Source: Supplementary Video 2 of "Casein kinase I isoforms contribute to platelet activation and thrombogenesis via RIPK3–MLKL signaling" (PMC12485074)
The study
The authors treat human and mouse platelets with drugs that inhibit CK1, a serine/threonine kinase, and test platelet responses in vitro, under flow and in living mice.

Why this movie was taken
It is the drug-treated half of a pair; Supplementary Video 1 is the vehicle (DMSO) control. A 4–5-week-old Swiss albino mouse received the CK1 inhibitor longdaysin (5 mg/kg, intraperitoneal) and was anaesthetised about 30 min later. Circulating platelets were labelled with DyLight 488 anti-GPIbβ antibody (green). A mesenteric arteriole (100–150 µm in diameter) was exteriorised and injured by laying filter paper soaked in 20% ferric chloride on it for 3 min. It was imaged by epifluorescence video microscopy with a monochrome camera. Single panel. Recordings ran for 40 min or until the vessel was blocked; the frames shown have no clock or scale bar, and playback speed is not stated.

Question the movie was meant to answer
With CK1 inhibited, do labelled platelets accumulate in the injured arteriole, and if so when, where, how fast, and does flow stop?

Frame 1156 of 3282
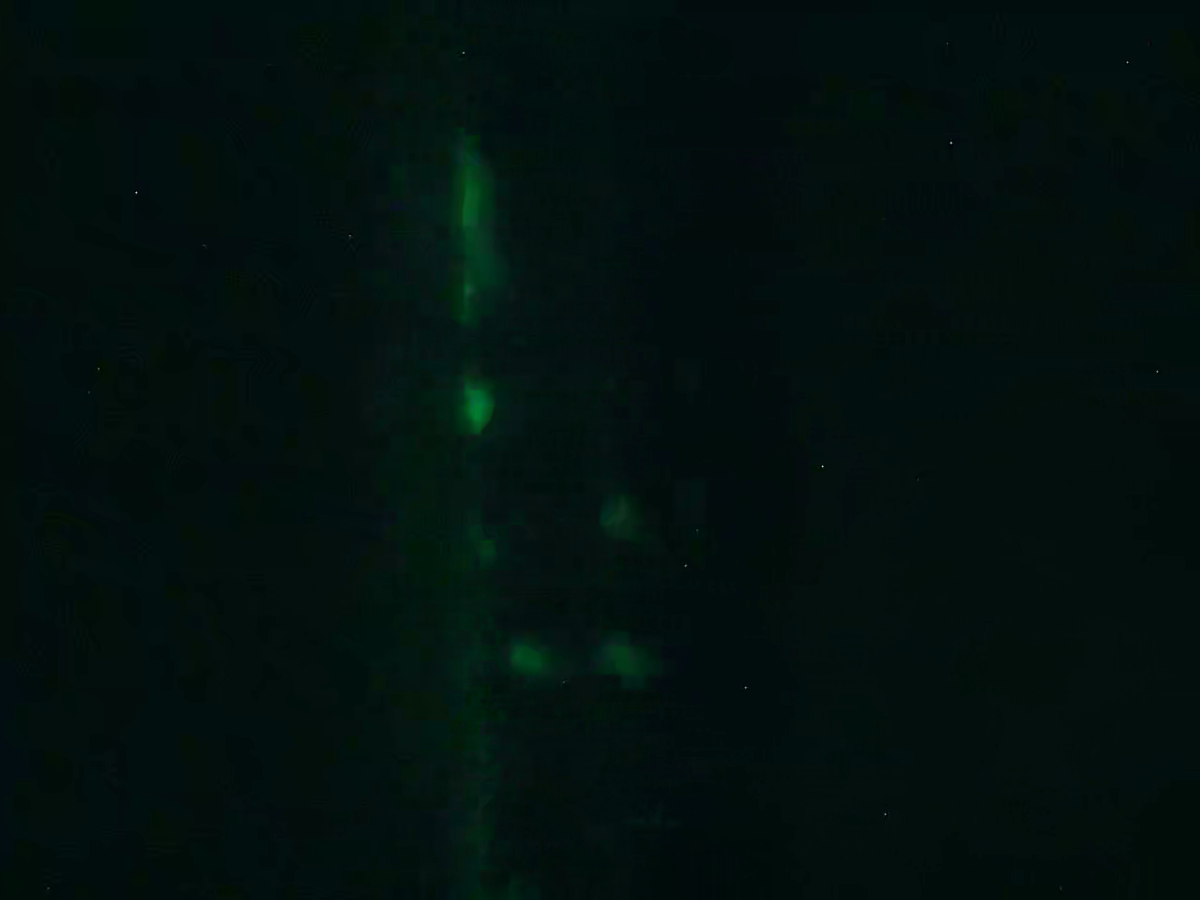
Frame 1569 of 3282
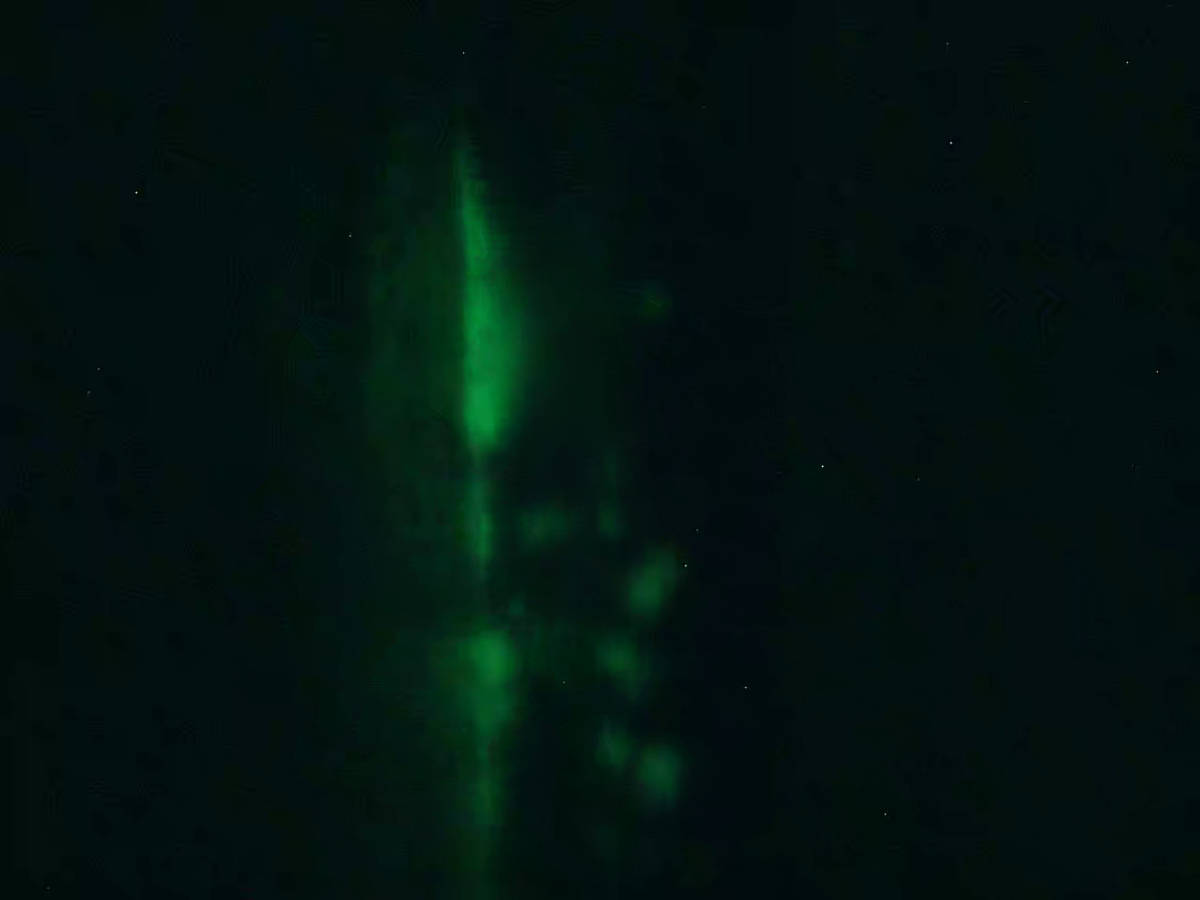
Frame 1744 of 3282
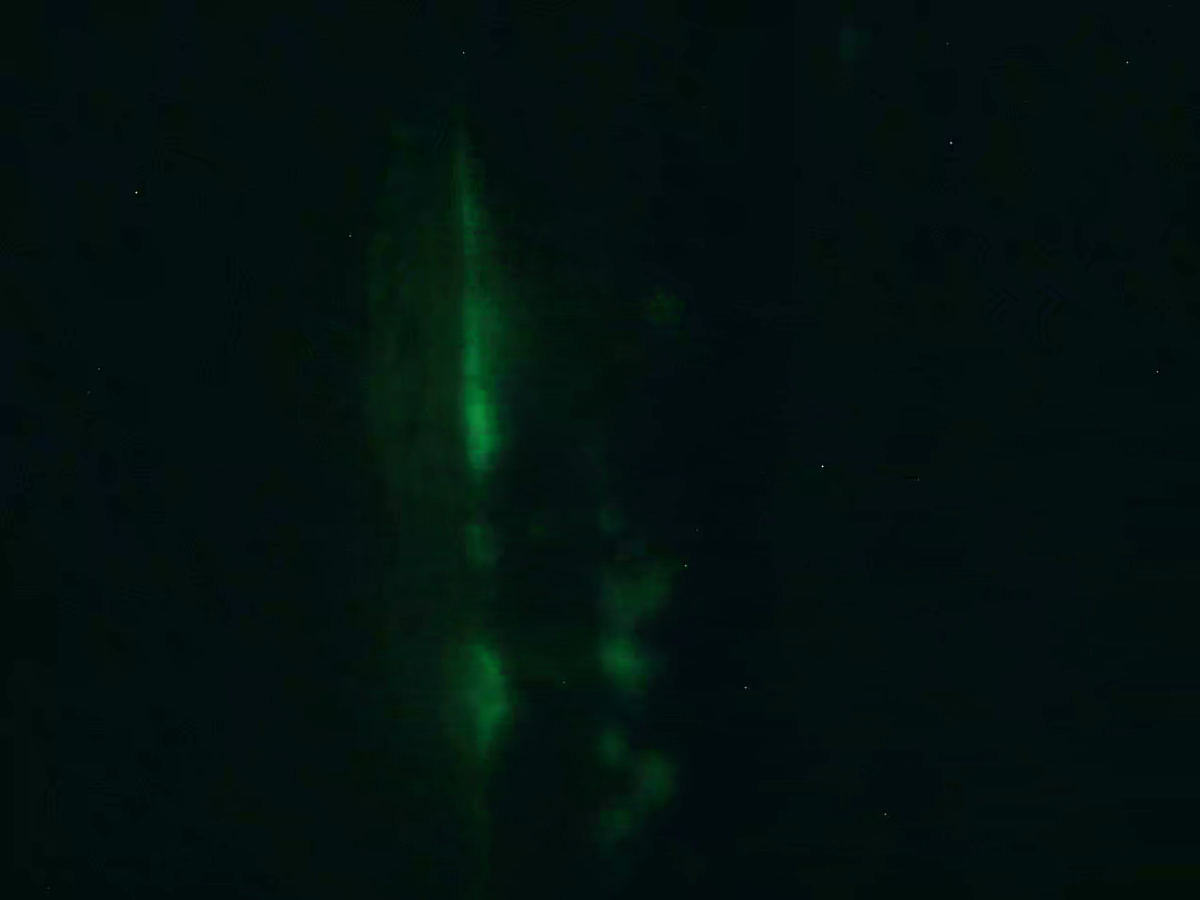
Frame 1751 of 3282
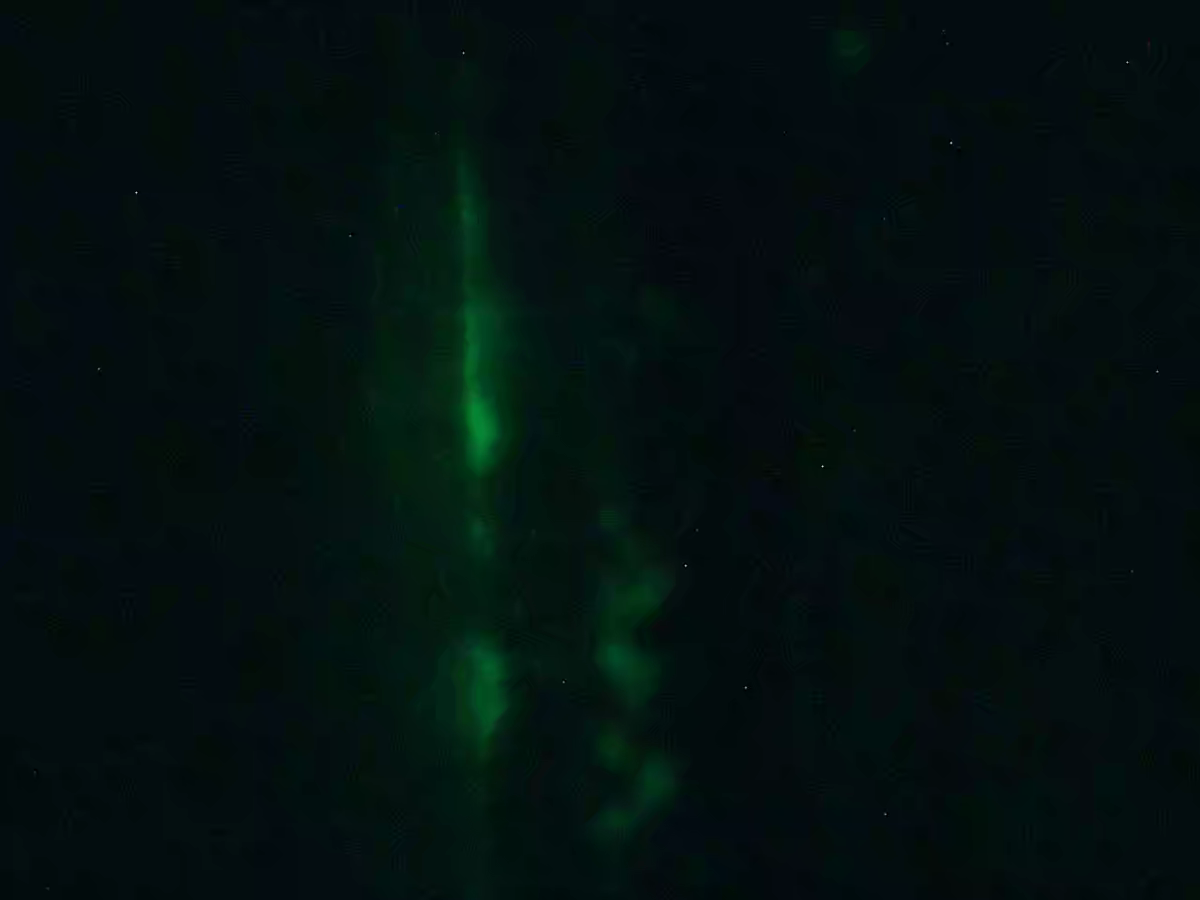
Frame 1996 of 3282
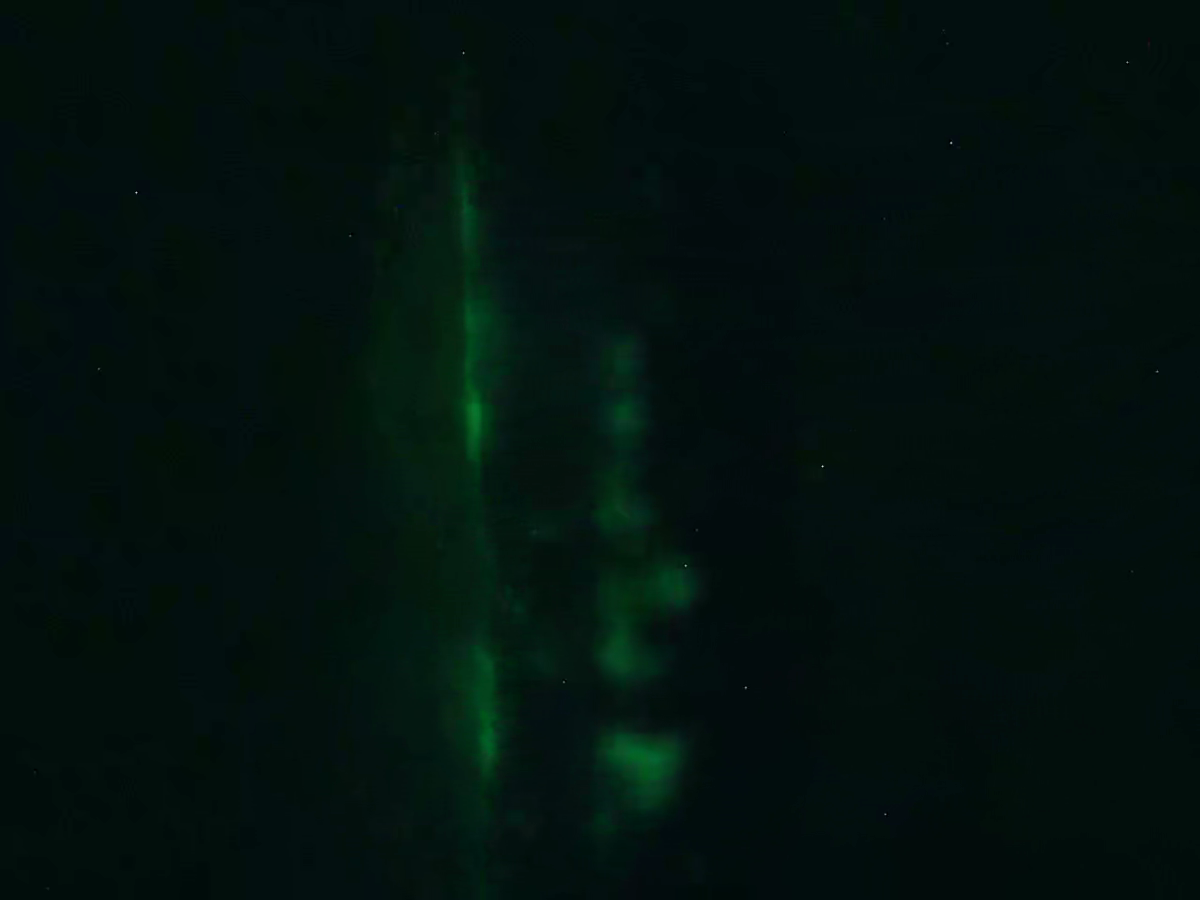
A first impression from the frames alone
One wall thrombus swells and collapses repeatedly with CK1 inhibited while neighbouring deposits hold. Seen: the compact mound becomes a wedge-shaped mass (1311), shrinks (1405), reaches its largest lumen-side bulge (1498), falls to a thin wall streak (1685–1751), thickens again by 2479 and thins by 2570. The row beside the dark strip does not fall in step, which argues against general defocus. Inference: recruitment is intact, but the outer platelets cohere poorly, as if sustained αIIbβ3 closure, secretion or fibrin anchoring were weak. That would point to a CK1 role in retention rather than adhesion. Established: untreated ferric chloride and non-occlusive thrombi also shed, so a drug effect is not shown by one vessel.

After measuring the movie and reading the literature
Drug-treated arteriole clot grows, shrinks, and regrows
In one mouse given a CK1 blocker, platelet deposits along one artery wall twice built up and then lost about half their signal, but losses were not limited to one clot, some also occurred in the single untreated vessel, and the cause is untested.

Neither the cause nor a drug effect could be tested: there is one vessel per arm, no flow reading, no z-stack, and no departing embolus was identified.

What is seen is that platelet deposits in this longdaysin-treated arteriole did not simply grow slowly. The upper wall mound peaked near frame 1267, lost 48% of its signal by 1357, peaked again at 1519, and was down 56% by 1729. A brightness-independent area shows the same two cycles. The wall stayed put, the mound base stayed sharp and nothing saturated. Against this, background and hot pixels step during the first cycle, the mid-mound edge is blurred at 1351, and a more distant row fades 23-24%. The depth is therefore probably inflated, though not explained away.

Two parts of the first reader's account fail. It is not one thrombus with steady neighbours: a second deposit on the same wall fell 49% and 40%, and brightness fell by more than 35% in 7 of 8 and then 8 of 8 wall windows. The row that behaved differently lies outside the authors' lumen lines. The cycle ending at 2570 spans a pan and new bulge sites.

The vehicle vessel is not free of loss either. Falls above 35% occurred in 0 of 8, 1 of 9, 1 of 8 and 2 of 8 windows, the largest 52%. In the one stretch of matched length the contrast is 1 of 9 against 7 of 8 and 8 of 8. That suggests a difference between these two vessels, but the vehicle vessel is filling towards blockage, so flow differs as well as drug.

The best reading is turnover of a loosely held platelet layer on a stable base in an open vessel. A vessel-wide flow change could also explain losses along the whole wall, and 1519-1543 looks partly like flattening, since mid-mound brightened while narrowing. Weak integrin closure would fit the paper's human platelet data, but fibrinogen binding in platelets from dosed mice differs only at p=0.2547. Growth was slower and adhesion on collagen lower, so retention rather than adhesion is not established.

The paper says occlusion was not stable, yet its last still, by eye, precedes the first collapse. The nearest result opened is unstable thrombi under P2Y12 blockade. What is left as new is a description of two cycles in one CK1-inhibited vessel. Size traces from the authors' 6 vehicle and 8 longdaysin mice would settle it.

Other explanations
Rivals overlap, so the percentages do not sum to 100. (1) Ordinary turnover of a non-occlusive ferric chloride thrombus, independent of drug: for, some vehicle windows also fall, up to 0.52 p95; the vehicle thrombus is filling its vessel, a different flow state; against, fewer windows in the matched-length stretch; about 50%. (2) Vessel-wide change in flow, tone or pressure: for, nearly every window of the wall falls in both cycles and both same-wall deposits have a peak near 1615-1621; against, fixed wall edge and different timing of cycle 1 (mound signal peak 1267, lower deposit 1333); flow unmeasured; about 25-30%. (3) Contraction or flattening without loss: for, at 1519-1543 the mound narrows while mid-mound brightness rises 95 to 104, and PMC2853564 attributes a similar decline to likely contraction; against, brightness and signal both fall at 1321-1357 and 1621-1687; about 20%. (4) Focus, exposure or codec: for, 23-24% falls in the other row, background steps, blurred mid-mound edge at 1351; against, sharp base, stable hot pixels, brightness-independent area; about 15%. The other row is a weak biological control: it lies outside the arteriole lines drawn in Fig. 5A.

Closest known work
Nearest opened: PMC2853564 (passages): P2Y12 blockers gave smaller, unstable thrombi with 4-5 fold more emboli on ruptured mouse carotid plaques, with fluorescence time courses. Same: antiplatelet drug and instability. Differs: target, injury, vessel, emboli counted, groups compared. PMC5576334 (passages): beta3 DiYF mice, ferric chloride carotid, thrombi easily washed away; genetic. PMC9604507 (passages): review of reversible alphaIIb-beta3 activation and embolization; CK1 not in the passages read. PMC5954114 (passages): GAS6/TAM loss, small unstable aggregates. PMC8745592 (abstract only): Syk and stability. PMC12485074 (source, opened). Left as new: only a single-vessel description of two build-up and loss cycles under a CK1 inhibitor.

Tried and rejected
Saturation, wall displacement and repeated frames rejected; focus and exposure rejected as main cause, not as contributors. A cycle ending at 2570 rejected. My first statement that the vehicle shows no local loss above about a quarter of its signal once established was wrong by the finer window test and is withdrawn. Recapture of shed platelets downstream: lagged correlation reached only 0.54 at the edge of the range, over two cycles, so not claimed. Embolus counting and flow could not be done.

